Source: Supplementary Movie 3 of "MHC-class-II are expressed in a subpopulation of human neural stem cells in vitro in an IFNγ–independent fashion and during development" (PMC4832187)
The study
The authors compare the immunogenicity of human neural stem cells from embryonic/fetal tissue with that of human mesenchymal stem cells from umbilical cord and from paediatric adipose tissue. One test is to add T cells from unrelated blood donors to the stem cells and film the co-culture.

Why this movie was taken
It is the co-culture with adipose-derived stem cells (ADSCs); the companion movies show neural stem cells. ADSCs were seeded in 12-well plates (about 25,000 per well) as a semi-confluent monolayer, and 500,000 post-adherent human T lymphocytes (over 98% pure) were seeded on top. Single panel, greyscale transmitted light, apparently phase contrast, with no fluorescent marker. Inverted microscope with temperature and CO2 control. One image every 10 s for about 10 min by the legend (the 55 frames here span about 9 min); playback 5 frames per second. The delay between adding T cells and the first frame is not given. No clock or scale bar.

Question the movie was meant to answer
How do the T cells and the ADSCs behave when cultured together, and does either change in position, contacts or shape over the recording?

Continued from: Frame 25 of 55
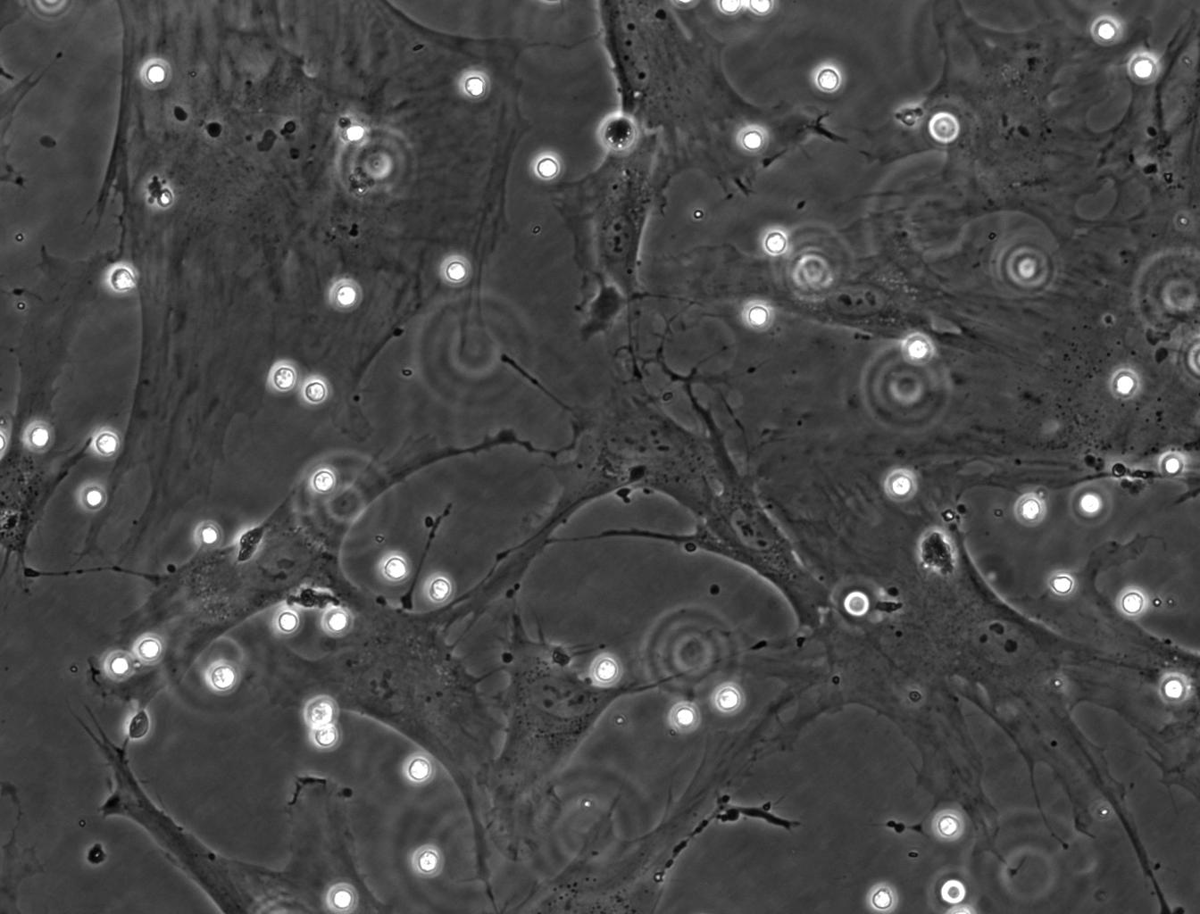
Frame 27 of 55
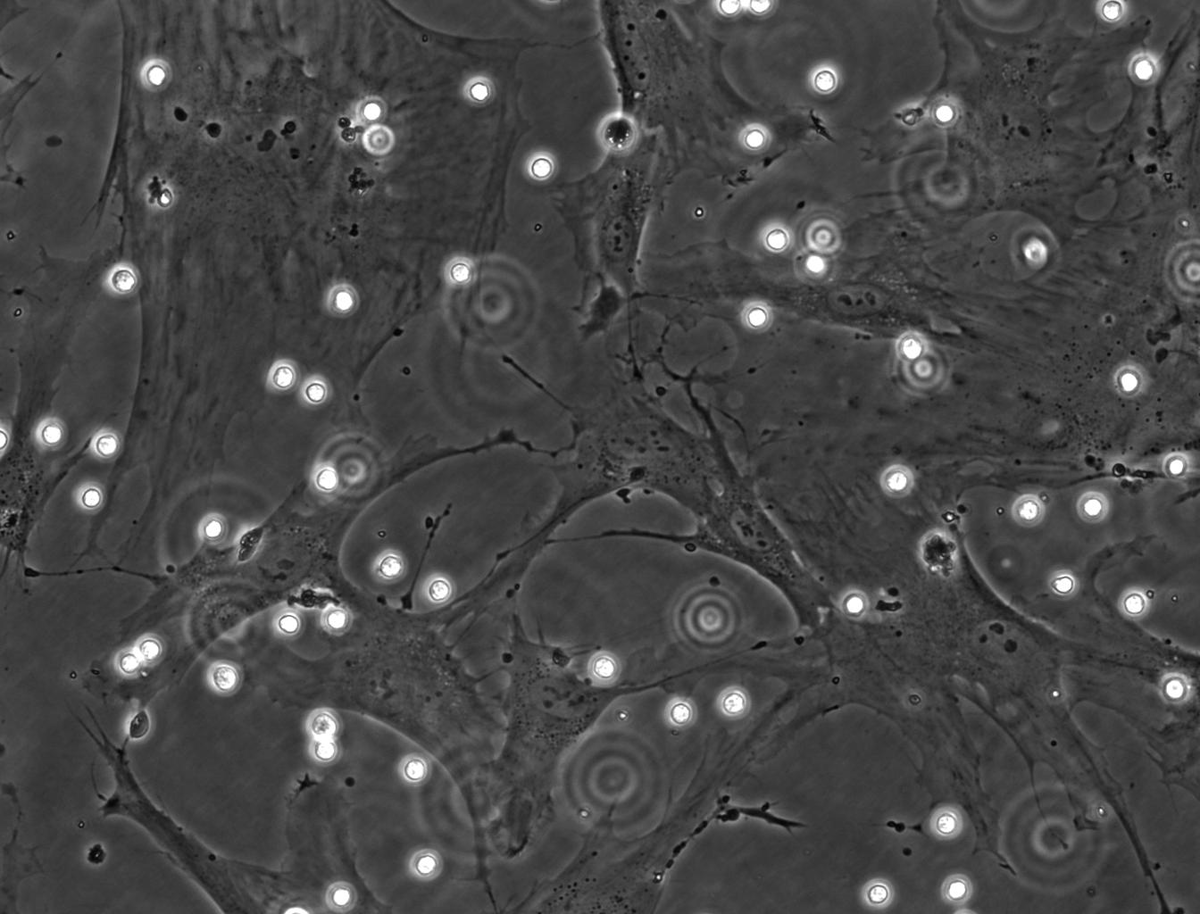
T cells keep settling onto the stem cells, and sinking still explains most of the new arrivals. Above the elongated stem cell, what looked like one suspended object resolves into two lymphocytes at different heights: one reaches the monolayer within 20 s while the other is still sharpening beside it. Two newcomers near a stem-cell process tip close to about one diameter and now touch, whereas the T cells flanking the granular body have stopped converging, which argues against sustained attraction there.

Adhesion to stem cells remains weak. The touching pair beside a stem-cell margin slides together by about half a diameter, so its cells stay with each other, through cohesion or shared flow, rather than anchoring below. One arrival comes into focus elongated; it could be an early polarised T cell or a damaged one.

The stem cells remodel without needing contact. The angular rim noted earlier collapses to a small dark remnant, and another margin folds up with no settled T cell touching it, consistent with routine actin turnover.

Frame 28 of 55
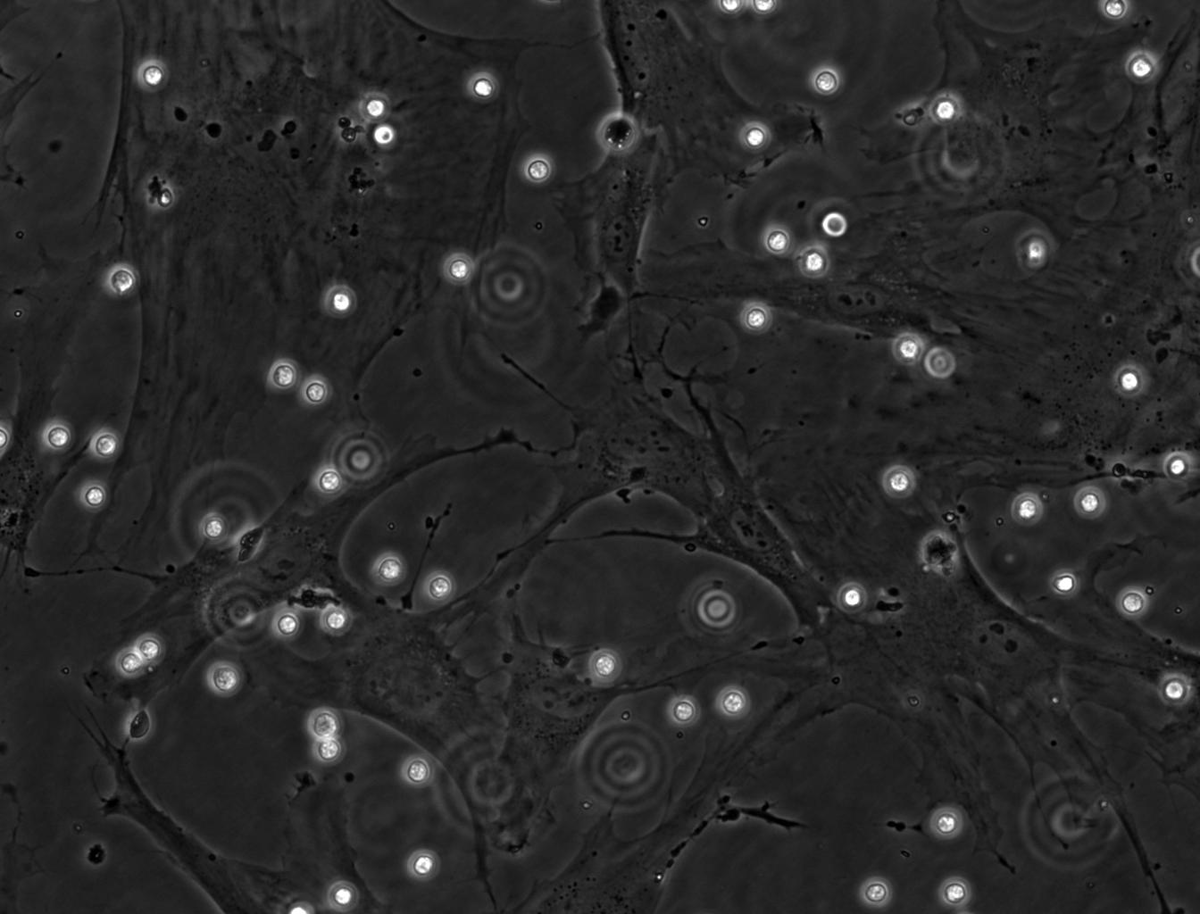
T cells still in the medium are carried by a gentle current that barely moves those already on the monolayer. Nearly all the defocused lymphocytes shift the same way, by about half to one cell diameter, while settled cells mostly move only a small fraction of a diameter in mixed directions. Flow naturally slows near a surface, so their relative stillness does not require integrin adhesion, though weak tethering could add to it.

One sinking T cell comes fully into focus beside a resident on the striated stem cell. The late arrival above the elongated stem cell sharpens but drifts away from its neighbours, and another drifts off a settled partner, so that apparent overlap was not contact. The two lower touching pairs persist, without spreading. The elongated arrival stays in place with no clear leading edge.

T-cell mottling returns as the field dims, an exposure effect. The stem cells stay spread and connected, with only small changes at ruffled margins.

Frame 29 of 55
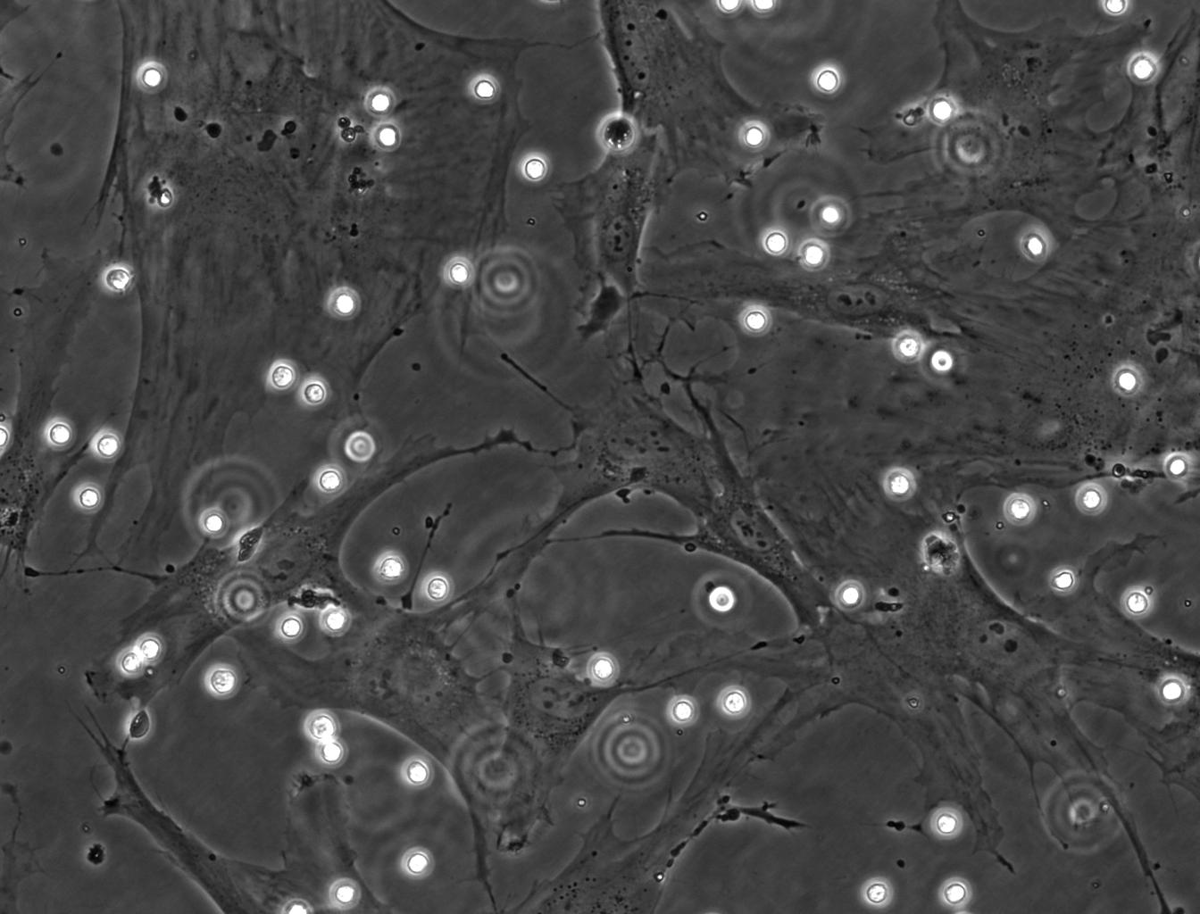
Sedimentation under a weak current still governs the T cells. Over the central gap, one lymphocyte comes almost into focus within this interval, while those beside a settled T cell on the left-hand stem cell, above the striated stem cell and near the elongated stem cell also sharpen as they sink. Cells still high in the medium shift together by roughly half a diameter. Those on the monolayer mostly move a third of a diameter or less in mixed directions, as slower flow near a surface would produce.

Arrival near another T cell does not lead to capture: newcomers keep their spacing from residents, and two neighbours over the broad stem cell move slightly apart. The two lower touching pairs persist, one turning slightly as a unit, which suggests its cells are held to each other more firmly than to what lies beneath. No T cell visibly spreads, and the elongated one stays in place. The stem cells are essentially unchanged, so these landings provoke no visible retraction within 10 s.

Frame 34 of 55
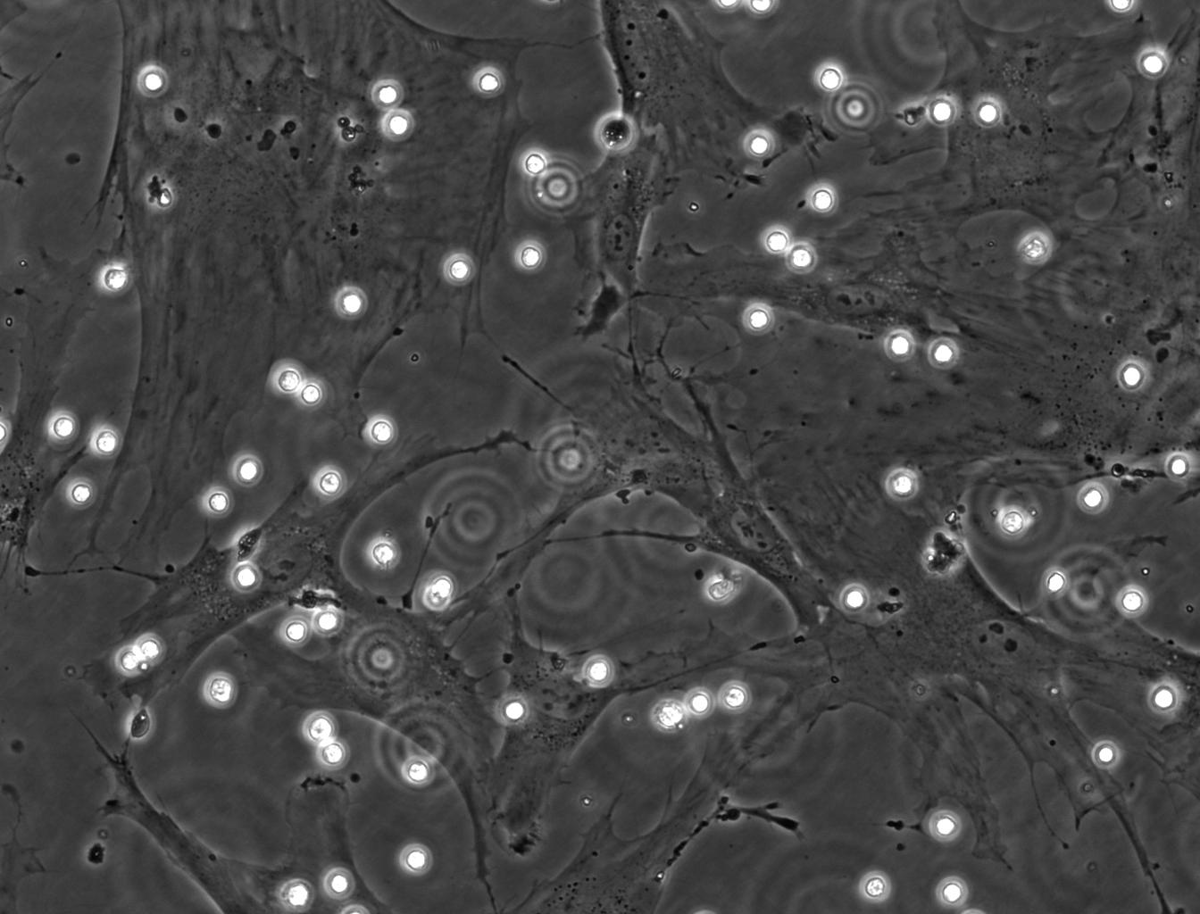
T cells keep raining onto the stem cells, and the medium carries each one only until it lands. At least seven sinking lymphocytes come into focus over these 50 s, several drifting one to two diameters in a shared direction as they descend. The one that lands on the left-hand stem cell then holds its place to within about half a diameter, as slow near-surface flow, weak tethering or both would produce.

Landing also builds T-cell contacts. One newcomer settles against a resident below the central gap, and the two then edge together toward a third. Another descends onto a T cell at the edge of the neighbouring gap, so they now overlap. Other neighbours close up, but the two near the elongated stem cell move slightly apart, arguing against general attraction. One T cell over the central gap looks irregular; fringes from suspended cells make early spreading uncertain.

The stem cells stay spread. A right-hand lamella between T cells folds to a thin dark edge, but similar folding occurred without contact, so routine remodelling suffices.

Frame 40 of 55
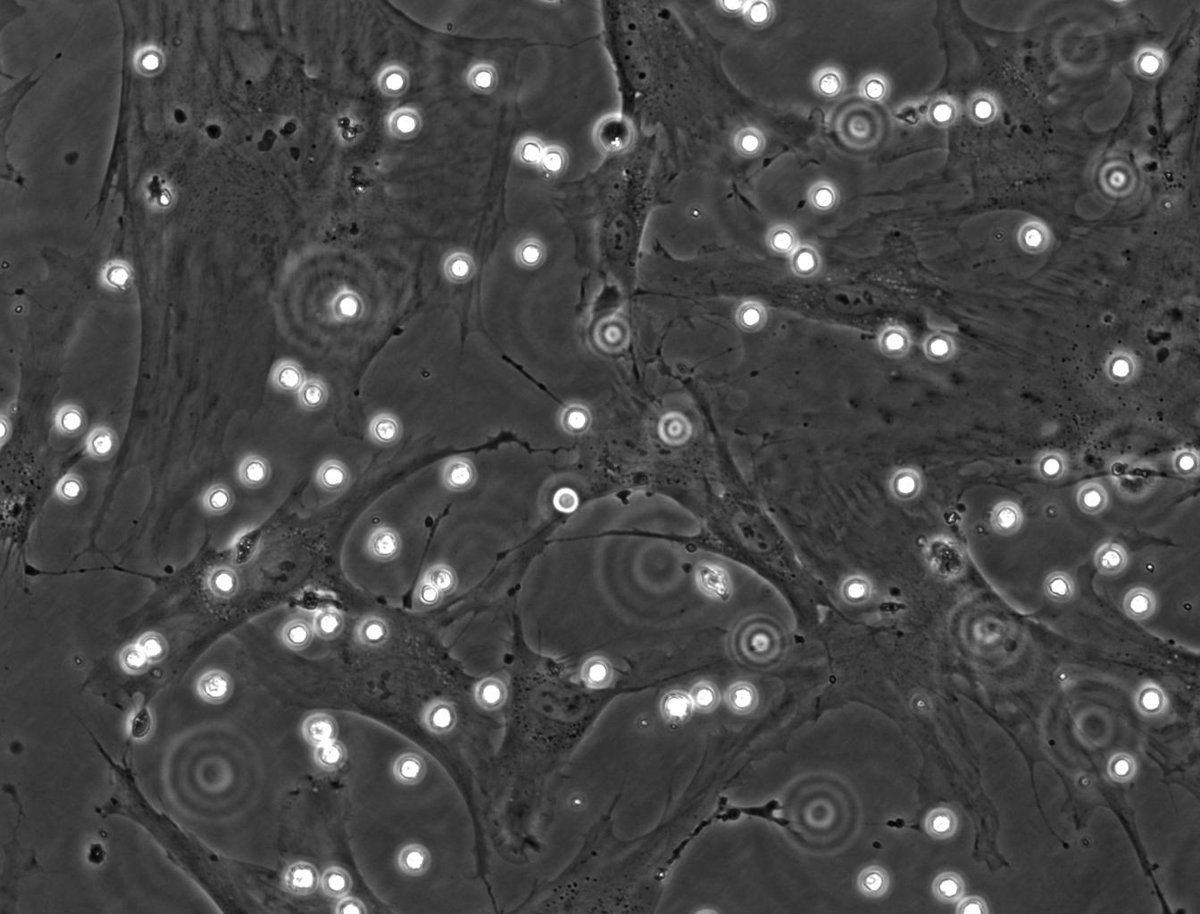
T cells are still raining onto the stem cells, with about eight coming into focus over this minute, usually within 20 to 40 s of appearing as blurred bodies. Most stay round once down and then creep less than a diameter.

The strongest hint of active behaviour so far comes from the irregular T cell over the central gap. Its outline stays angular, changes between frames and ends elongated, while its neighbours stay round. This is probably early cortical remodelling and polarisation, though a damaged cell remains possible. It has barely travelled and lies over plastic beside a stem-cell margin, so recognition of the stem cell is not shown.

A newcomer beside the upper stem-cell process lands about a diameter from a resident and touches it by frame 40, while two T cells on the striated stem cell move apart, so eddies could explain both. The overlapping pair at the neighbouring gap's edge now lies side by side.

The stem cells remain spread and connected, without visible retraction beneath the new arrivals.

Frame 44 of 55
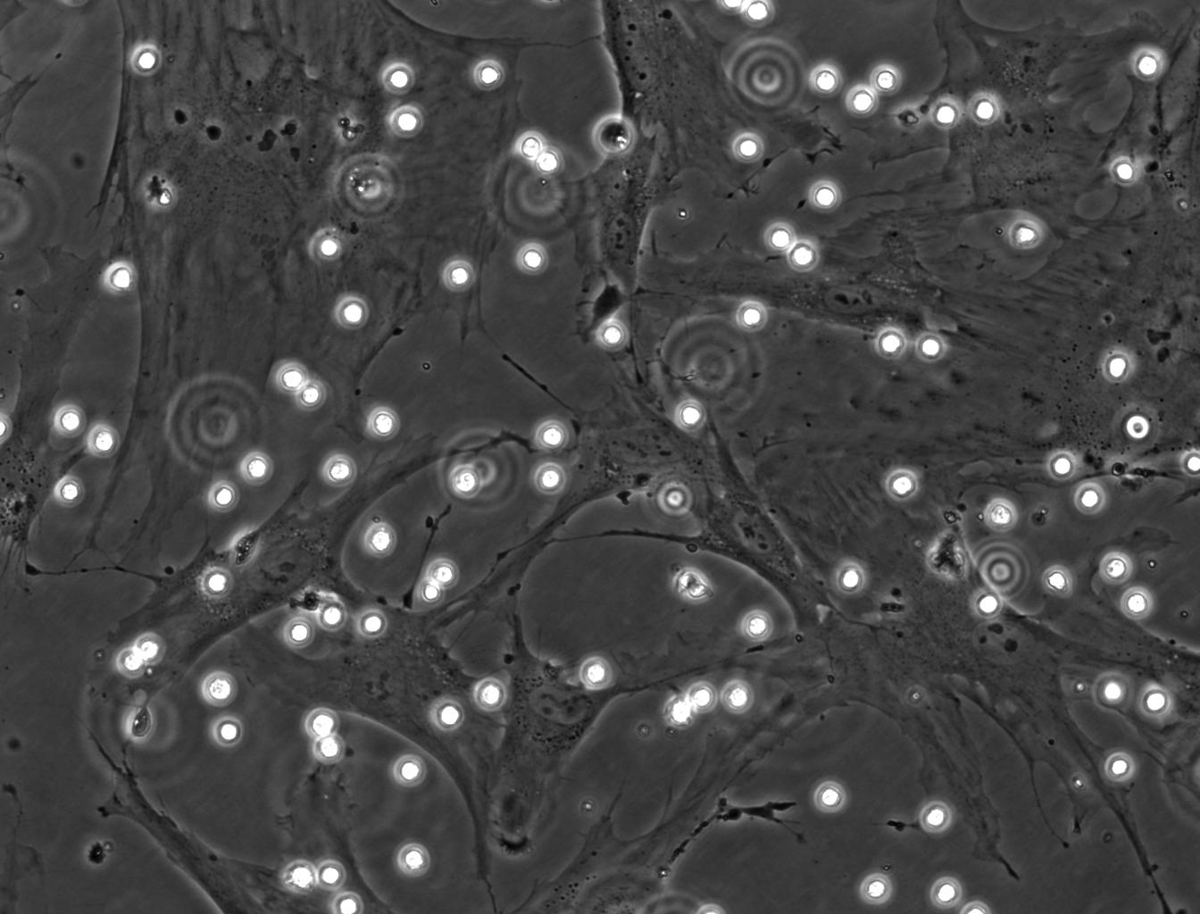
The irregular T cell over the central gap now behaves like a crawling cell. It lengthens, becomes compact with a small projection, elongates again and then gathers in, and in every step its body advances the same way, by about one diameter over 40 s, while a thin tip stays behind on the opposite side. That trailing tip resembles the uropod that polarised human T cells carry at the rear (PMC3428288). Actin protrusion at the front and myosin contraction at the rear probably drive it; neighbouring settled cells do not share its steady heading, so drift alone is a poor explanation, although a damaged cell could also look distorted.

Sinking still delivers T cells: about ten come into focus over these 40 s, most drifting the same way as they descend. Two near the central junction close to about two diameters without touching. One leaves a stem-cell process tip as it approaches, so that contact did not hold. A T cell over the upper-right gap becomes angular again after having rounded up. Neither irregular cell shows arrest or spreading against a stem cell.

A stem-cell margin where one newcomer lodges looks darker and thicker, but it was already dark before landing. Ruffles elsewhere change without contact, so a response is not established.

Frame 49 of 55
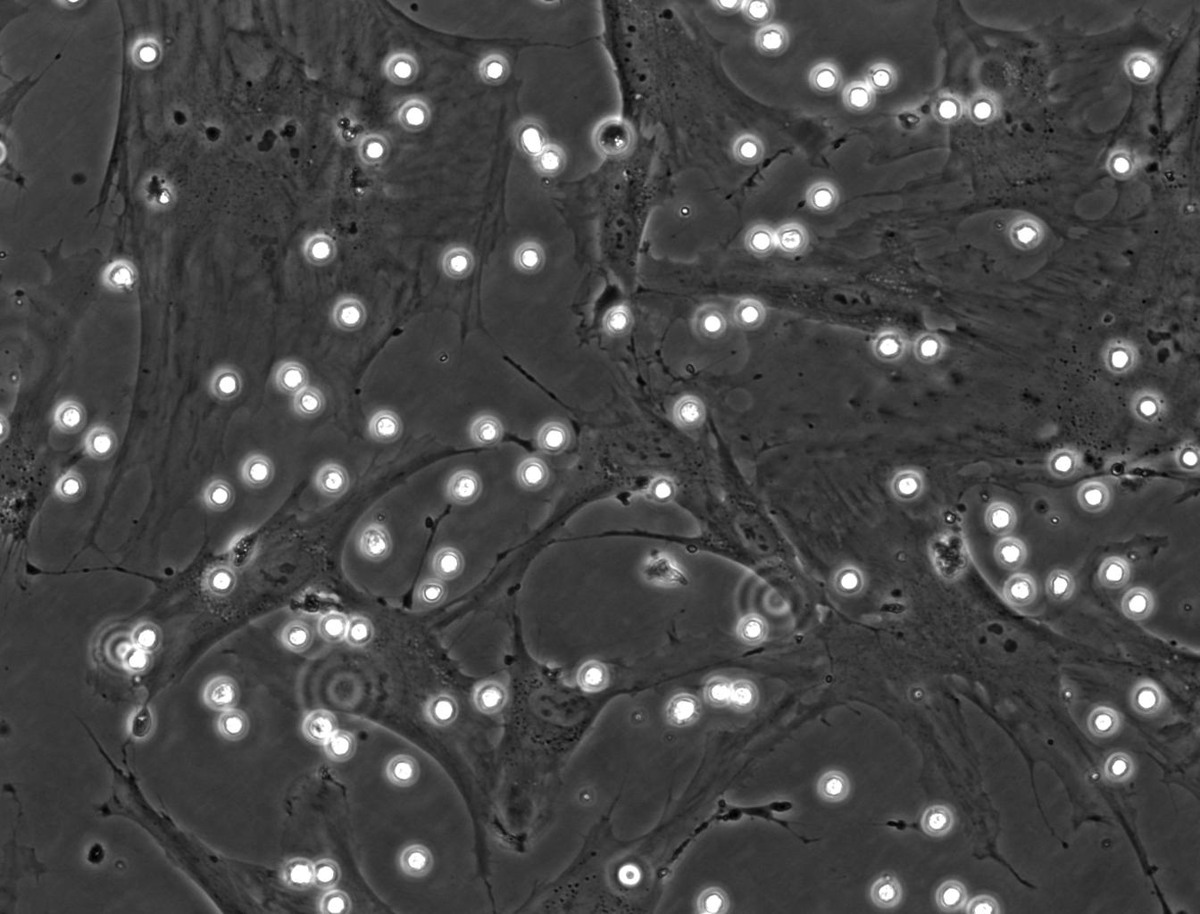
The irregular T cell over the central gap now looks most like an early crawler. It flattens, losing phase brightness as it thins, repeatedly elongates and re-forms, then moves about one diameter with a thin extension trailing behind. Nearby round cells barely shift, so drift alone is a poor explanation; actin protrusion at the front and myosin contraction at the rear probably are at work. Damage could also dim and distort it. A second T cell, over the adjacent gap, turns mottled and irregular without travelling, perhaps starting to spread. Both lie largely over plastic, so stem-cell recognition is still not shown.

Most T cells remain round, and about nine more sink into focus. Contacts between them are loose: in the lower central trio, the middle cell leaves one neighbour for the other, and the overlapping pair at the gap's edge separates by a short distance. The elongated outline in the upper pair is probably two overlapping cells, since a sinking cell came down there.

The stem cells stay spread, with only minor changes at their edges.

